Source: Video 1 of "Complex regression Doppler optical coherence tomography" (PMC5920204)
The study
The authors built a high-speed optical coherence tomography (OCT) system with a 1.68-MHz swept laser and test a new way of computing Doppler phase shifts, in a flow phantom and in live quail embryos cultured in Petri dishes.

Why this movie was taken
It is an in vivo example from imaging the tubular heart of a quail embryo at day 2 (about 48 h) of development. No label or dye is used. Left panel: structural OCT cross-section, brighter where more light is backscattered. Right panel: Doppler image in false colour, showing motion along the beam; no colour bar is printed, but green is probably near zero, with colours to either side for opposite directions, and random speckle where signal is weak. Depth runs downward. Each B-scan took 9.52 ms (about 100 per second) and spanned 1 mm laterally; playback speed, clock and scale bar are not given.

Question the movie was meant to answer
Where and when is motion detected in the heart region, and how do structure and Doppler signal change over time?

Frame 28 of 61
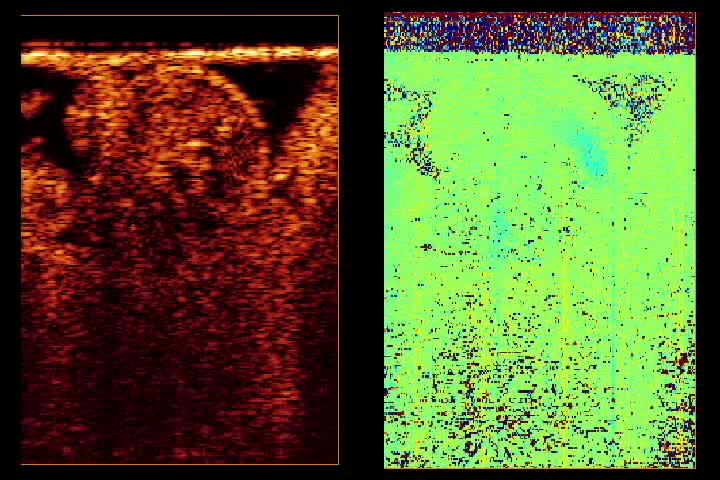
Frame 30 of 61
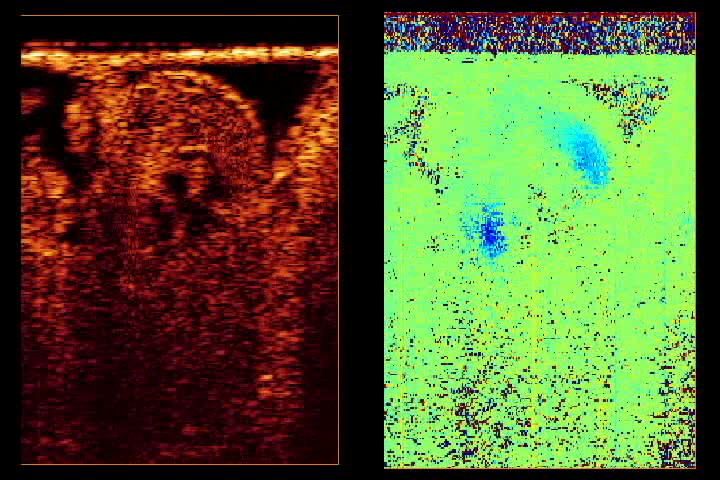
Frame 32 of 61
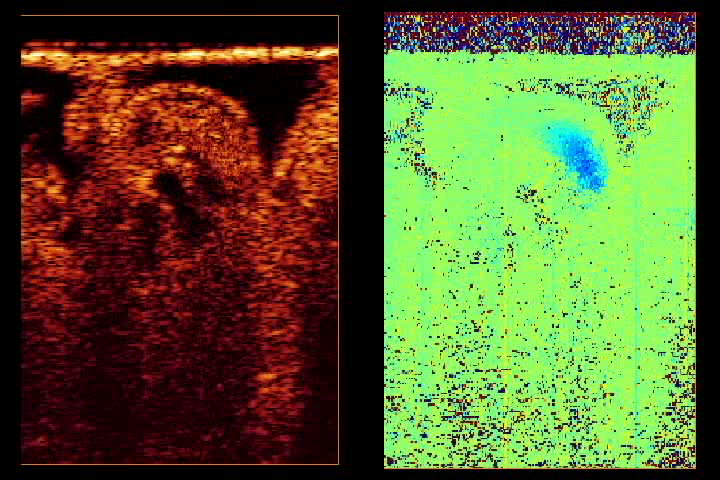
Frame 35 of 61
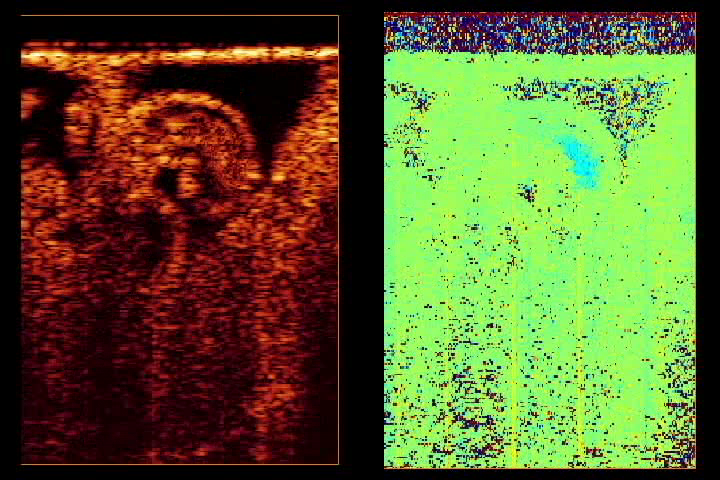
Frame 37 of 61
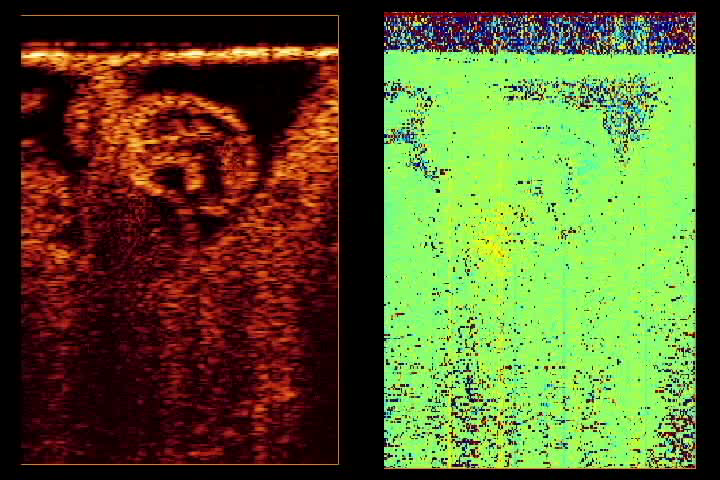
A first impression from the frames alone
Early ejection moves blood deeper in both limbs at once, before the arch between them visibly empties. Seen: at frames 1-4, 28-31 and 55-58 the flank and the deep site carry the same Doppler sign, while the arch is still wide and its crest has barely sunk. The deep pulse reaches a larger shift than the flank (frames 30 and 57) and then collapses within about a frame, while flank flow continues. Inference: if the arch joins the two limbs, blood would leave it both ways and the arch should shrink at once, but it narrows mainly after the deep pulse ends. The missing volume may come from a neighbouring part of the loop outside the section, where squeezing starts. Otherwise the two sites are not joined through this arch. Brief bidirectional ejection, with one exit then shut, would be an informative pumping mode for a valveless tube, but axial sign alone does not give direction along the tube.

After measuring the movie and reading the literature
Heart tube may spill blood backward as squeezing starts
In one quail embryo heart filmed on about day 2, each of three beats began with blood moving deeper on both sides of the looped tube before the visible arch had shrunk much, possibly because some blood briefly slips back through the entrance.

Whether blood really leaves the loop by both ends could not be tested: one plane and axial sign cannot give direction along the tube. The only other movie does not repeat the pattern. What can be seen is one embryo, one section and three ejections.

In 3 of 3 ejections, blood in the right flank of the arch and at a deeper site on the left takes the same Doppler sign. The deep signal is the stronger in 3 of 3, though clipped. It collapses within one frame in 2 of 3 and more slowly in the first, while flank flow goes on to peak in all three. In both visible onsets the right crest has made only 6-12% of its descent when the deep pulse is strong and the flank is already near 70% of peak. The arch is not wholly still by then, but tissue beneath it changes earlier and more, in 2 of 2. Contraction starting in a neighbouring segment could therefore supply the blood; that cause is inferred.

Tissue motion is too slow to explain the signals, and wrapping is unlikely because the pulse grows from small negative values.

The best explanation, at about 55%, is a brief backward spill through a valveless inlet. It rests on three things: the deep site later carries a longer flow of opposite sign; a weak same-sign bridge spans the left limb and crest in 6 of 6 onset frames; and the authors draw upward inflow and downward outflow in another heart view. Three results count against it. The bridge is no stronger than wall motion. In the opposite phase it is clear only near the deep site. And about half of the positive deep flow comes before the arch re-expands, so the deep limb is not simply refilling this arch. A separate lumen, or local displacement by a contraction front, remains possible. The shutting of one exit is not seen.

In the day-3 movie the presumed inflow limb never reverses during four outflow surges. Cushions are said to limit reverse flow better with age, but stage and plane both differ.

Fig. 6(a) prints the same-sign moment, and the text reports only its maximum speed. The nearest work opened is reverse flow through the zebrafish AV canal before valves; retrograde flow is also reported in mouse and normal avian hearts. What is left as new is the two-limb timing in this one embryo: a modest new case, worth a gated 4D check.

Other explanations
1. Both sites carry flow the same way along the tube, or the deep site is another lumen (about 25%). For: axial sign only, one plane; half the positive flow precedes arch re-expansion. Against: weak bridge in 6 of 6 onset frames; longer opposite-sign phase. Not excluded.
2. Local displacement of blood by a contraction front, without net backflow through the inlet (about 15%). For: tissue beneath the arch changes at the same time as the pulse (2 of 2); the pulse is short. Against: nothing decisive.
3. Bulk tissue motion giving both signals (under 3%). Crest tissue shifts reach about 0.05 of scale, against deep medians of 0.35-0.48.
4. Phase wrapping or low-signal sign error (under 3%). The pulse grows from small negative values at frames 28 and 55, with almost no positive pixels (0-1%). The method's unwrapped limit is 400 mm/s against a reported 24 mm/s.

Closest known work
Nearest: PMC2773122 (passages opened), zebrafish ventricle-to-atrium reverse flow in the AV canal before valves. Same kind; there the chambers are identified, here direction is inferred. 
PMC7403774 (passages opened): 4D Doppler OCT, E9.25 mouse, forward and retrograde flow; in the right ventricle retrograde flow comes at early lumen opening, unlike this contraction-onset pulse.
PMC4173643 (passages opened): review; complex retrograde flow in normal zebrafish and avian hearts; Doppler OCT detects it in quail; AV cushions minimise regurgitation.
PMC9409458 (passages opened): review; cites quail pacing that increases retrograde flow (Ford 2017, not found in the open set, not read).
PMC7151090 (passages opened): cushions limit reverse flow better with stage.
PMC6463132 (passages opened): cardiac jelly occlusion proposed to prevent backflow.
PMC9695764 and PMC5753120: searched for backflow terms, no match.
Left as new, if real: two-limb timing relative to arch shrinkage in one day-2 quail heart.

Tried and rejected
Central-crest tracking (failed when the crest touched the surface). Wall-motion sign calibration (weak). Volume balance (no Doppler angle, clipped values). Real beat rate (clock unknown). Bulk motion, wrapping and repeated frames tested as causes and judged unlikely. My earlier reading that the deep positive flow simply refills the imaged arch was weakened: about half comes before re-expansion.

